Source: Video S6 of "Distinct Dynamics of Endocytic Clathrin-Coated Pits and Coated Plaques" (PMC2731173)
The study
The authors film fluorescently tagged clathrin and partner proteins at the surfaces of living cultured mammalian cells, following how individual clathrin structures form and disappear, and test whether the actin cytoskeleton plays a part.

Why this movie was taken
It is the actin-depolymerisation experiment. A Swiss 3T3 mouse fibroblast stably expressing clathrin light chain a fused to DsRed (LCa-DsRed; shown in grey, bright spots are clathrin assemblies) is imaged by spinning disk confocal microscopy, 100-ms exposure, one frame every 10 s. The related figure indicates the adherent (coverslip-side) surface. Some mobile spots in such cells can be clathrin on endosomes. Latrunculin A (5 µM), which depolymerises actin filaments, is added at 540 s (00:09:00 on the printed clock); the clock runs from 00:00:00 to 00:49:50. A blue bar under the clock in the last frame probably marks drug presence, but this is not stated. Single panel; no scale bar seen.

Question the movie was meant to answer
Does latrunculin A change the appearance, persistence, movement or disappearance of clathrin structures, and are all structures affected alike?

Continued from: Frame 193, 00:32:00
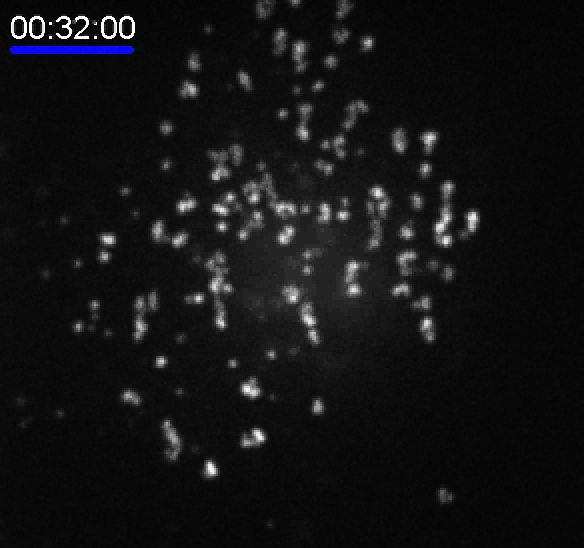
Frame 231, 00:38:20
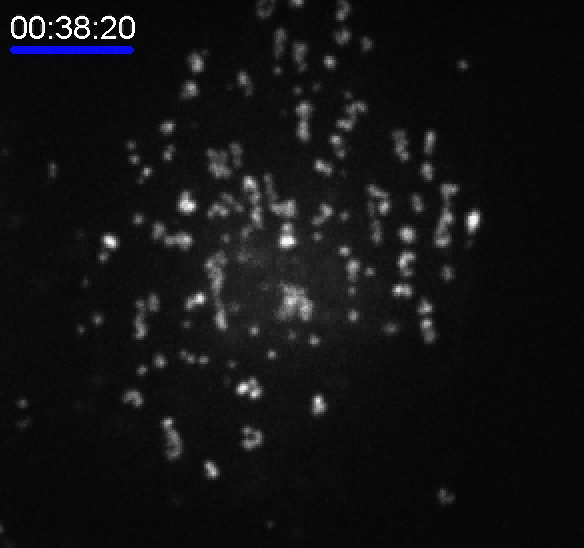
Nearly thirty minutes into latrunculin, the fibroblast still remodels clathrin within fixed sites, so actin loss seems to hold these assemblies in place without stopping coat growth or loss. The patch outside the marginal row dims briefly, then becomes compact and very bright by 00:38:20, which fits intermittent recruitment better than steady growth. An isolated patch on the lower side likewise brightens until 00:37:20, then fades partly where it sits. Near the diffuse glow, a spot separates from a short rod by 00:33:00, stays bright until about 00:36:10 and dims, perhaps by slow uncoating or pit departure. A nearby bar thins into separate spots.

Several lower and marginal patches show curved or hollow outlines, suggesting clusters of smaller coats, or plaques losing clathrin internally. The narrow line, marginal row and isolated far assembly persist. Small spots still appear on the opposite side, including a short file by 00:38:20, so some pit formation or endosome traffic probably tolerates the drug.

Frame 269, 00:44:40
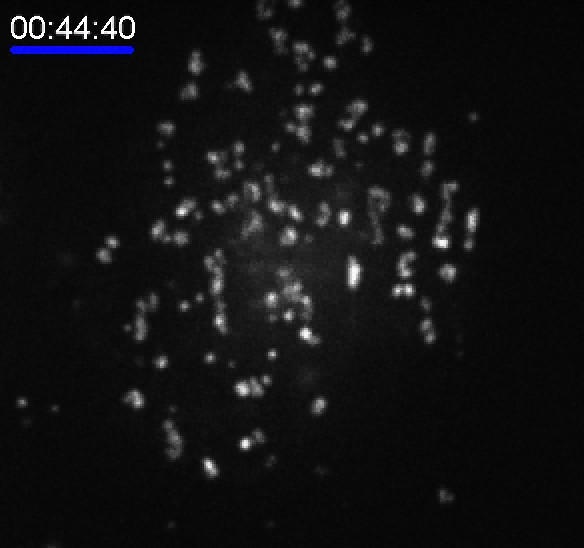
Thirty-five minutes into latrunculin, the fibroblast can still load clathrin into a fixed site, so coat growth there probably does not need dynamic actin. Between the diffuse glow and the marginal row, a dim column of spots, probably the bar that had thinned earlier, brightens in place from 00:39:20 and becomes a solid bright rod by 00:44:40. Taking minutes, this fits recruitment or accumulating pits that fail to leave better than arriving endosomes.

The cluster within the glow behaves oppositely: it splits, forms a curved band by 00:42:30, gathers again by 00:43:40 and then separates. Clathrin on endosomes or Golgi-derived membranes, perhaps moved along microtubules, could do this, so actin loss has not stopped all movement.

The patch outside the marginal row dims somewhat but gains a second, brightening focus at its lower end, so the site now forms a rod, as neighbouring coats added along one line would. Two very dim spots also settle outside the row's lower end, probably newly started coats. A hollow patch on the lower side resolves into two spots, favouring a cluster of smaller coats. The narrow line, marginal row and isolated far assembly persist.

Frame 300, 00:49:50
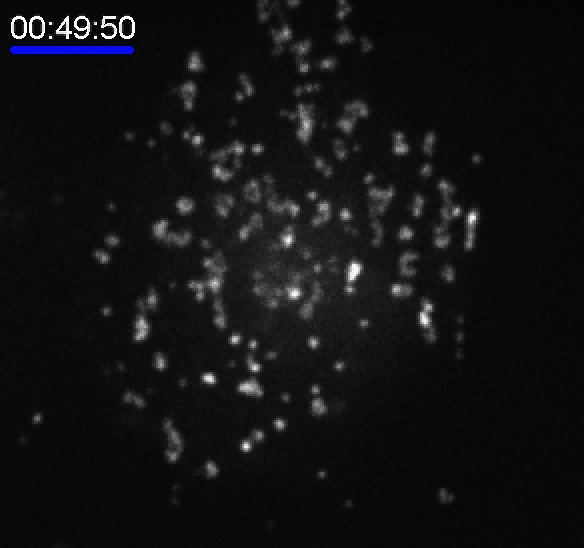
Nearly 41 minutes into latrunculin, the fibroblast still holds its large clathrin assemblies in place while small ones come and go, so actin loss affects them unequally. The narrow line, marginal row, a hook-shaped patch inside the row and the isolated far assembly keep their positions, as plaques that cannot move inward without actin would. Repeated pit formation at fixed sites remains possible.

Clathrin content within such sites still changes. Outside the row, the two foci join into one continuous rod, and a pair of spots below the row fills into a bright rod by 00:49:00, probably by recruitment. The earlier solid rod becomes a compact patch with a separate spot, so a pit cluster now seems likelier there than one rigid lattice. The dim spots outside the row's lower end are still there, now three in a short file.

Small spots become more numerous below the glow by 00:49:50, fitting actin-independent pits or mobile endosomes. Within the glow, a cluster compacts, spreads and disperses over minutes, so some movement survives. Ten-second sampling cannot prove that individual pits completed internalisation.

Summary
Clathrin triskelia build coats that form pits at the plasma membrane, and clathrin also sits on endosomes. Before the drug (00:00:00–00:08:50), this fibroblast kept a mixed population: small spots that rarely matched between frames on the side opposite the marginal rows, clusters that regrouped within 10–30 s, and sites that stayed put, such as the marginal row and the narrow line (my earlier "faint column"). The crowded zone and its glow, probably juxtanuclear endosomes and Golgi membranes, meanwhile travelled past the fixed sites by more than the marginal row's length. Latrunculin, which removes turning-over actin filaments, arrived at 00:09:00. The zone advanced further, slowed after about 00:13:00 and was nearly stationary by about 00:17:00. Spot number fell by about a third between 00:08:50 and 00:19:20, leaving mostly elongated, curved assemblies. About three-quarters of the sites held then were already occupied before the drug, and about three-quarters remained at 00:49:50, while their beads and brightness changed. Actin loss thus probably stabilised existing sites more than it created them. New fixed coats formed too: the rod outside the marginal row grew from a dim spot that appeared near 00:14:10. Small spots still came and went.

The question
Partly. The fibroblast's clathrin structures are not all affected alike. Large assemblies keep their places for at least 30 min under latrunculin (00:19:20 versus 00:49:50), as plaques unable to move inward would; other work finds that actin is needed for plaque uptake but not for conventional pits (PMC2947997). Small spots become fewer but still appear and vanish (00:25:40–00:49:50), so some pit formation probably continues. Persistence rises clearly: similarity of the clathrin pattern over one minute climbs from about 0.3 before the drug to about 0.8 by 00:25:00–00:30:00. An untreated Swiss 3T3 cell from the same study holds steady in spot number and persistence for 16 min, and fixed assemblies here do not dim as the small spots are lost, so time under illumination and bleaching are poor explanations. However, many sites persisted before the drug, and the travelling zone made the early pattern more changeable. One cell, 10-s sampling, no matched vehicle control and no internalisation marker leave individual pit lifetimes and cause unresolved.

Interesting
1. Several persistent assemblies are hooked, hollow or ring-like at 00:19:20 and 00:49:50. Plaques could lose clathrin centrally or bud at their rims, or pits could cluster around bare membrane. The shapes are fairly certain, the mechanism is not. Super-resolution imaging or electron microscopy of unroofed cells would distinguish these.

2. The marginal row and narrow line keep their linear order long after latrunculin. Integrin αvβ5 could anchor them: in HeLa cells it is required for large static clathrin structures, which still form when actin polymerisation is blocked (PMC6148028). Drug-resistant filaments might remain here. Persistence is clear, adhesion is a guess. Imaging integrin β5, paxillin and residual actin alongside clathrin, then disrupting integrins, would test it.

3. The crowded zone and glow travel past the fixed coats, keep moving for minutes after latrunculin, then halt and fade by 00:19:20. Cell-body movement that needs actin could stop as filaments are lost, or the membranes may simply have reached their destination and dispersed. I am sure of the movement and halt, unsure of the cause. Three-dimensional imaging with a nuclear stain, AP-2, AP-1 and endosome markers, plus drug washout and vehicle controls, would help.

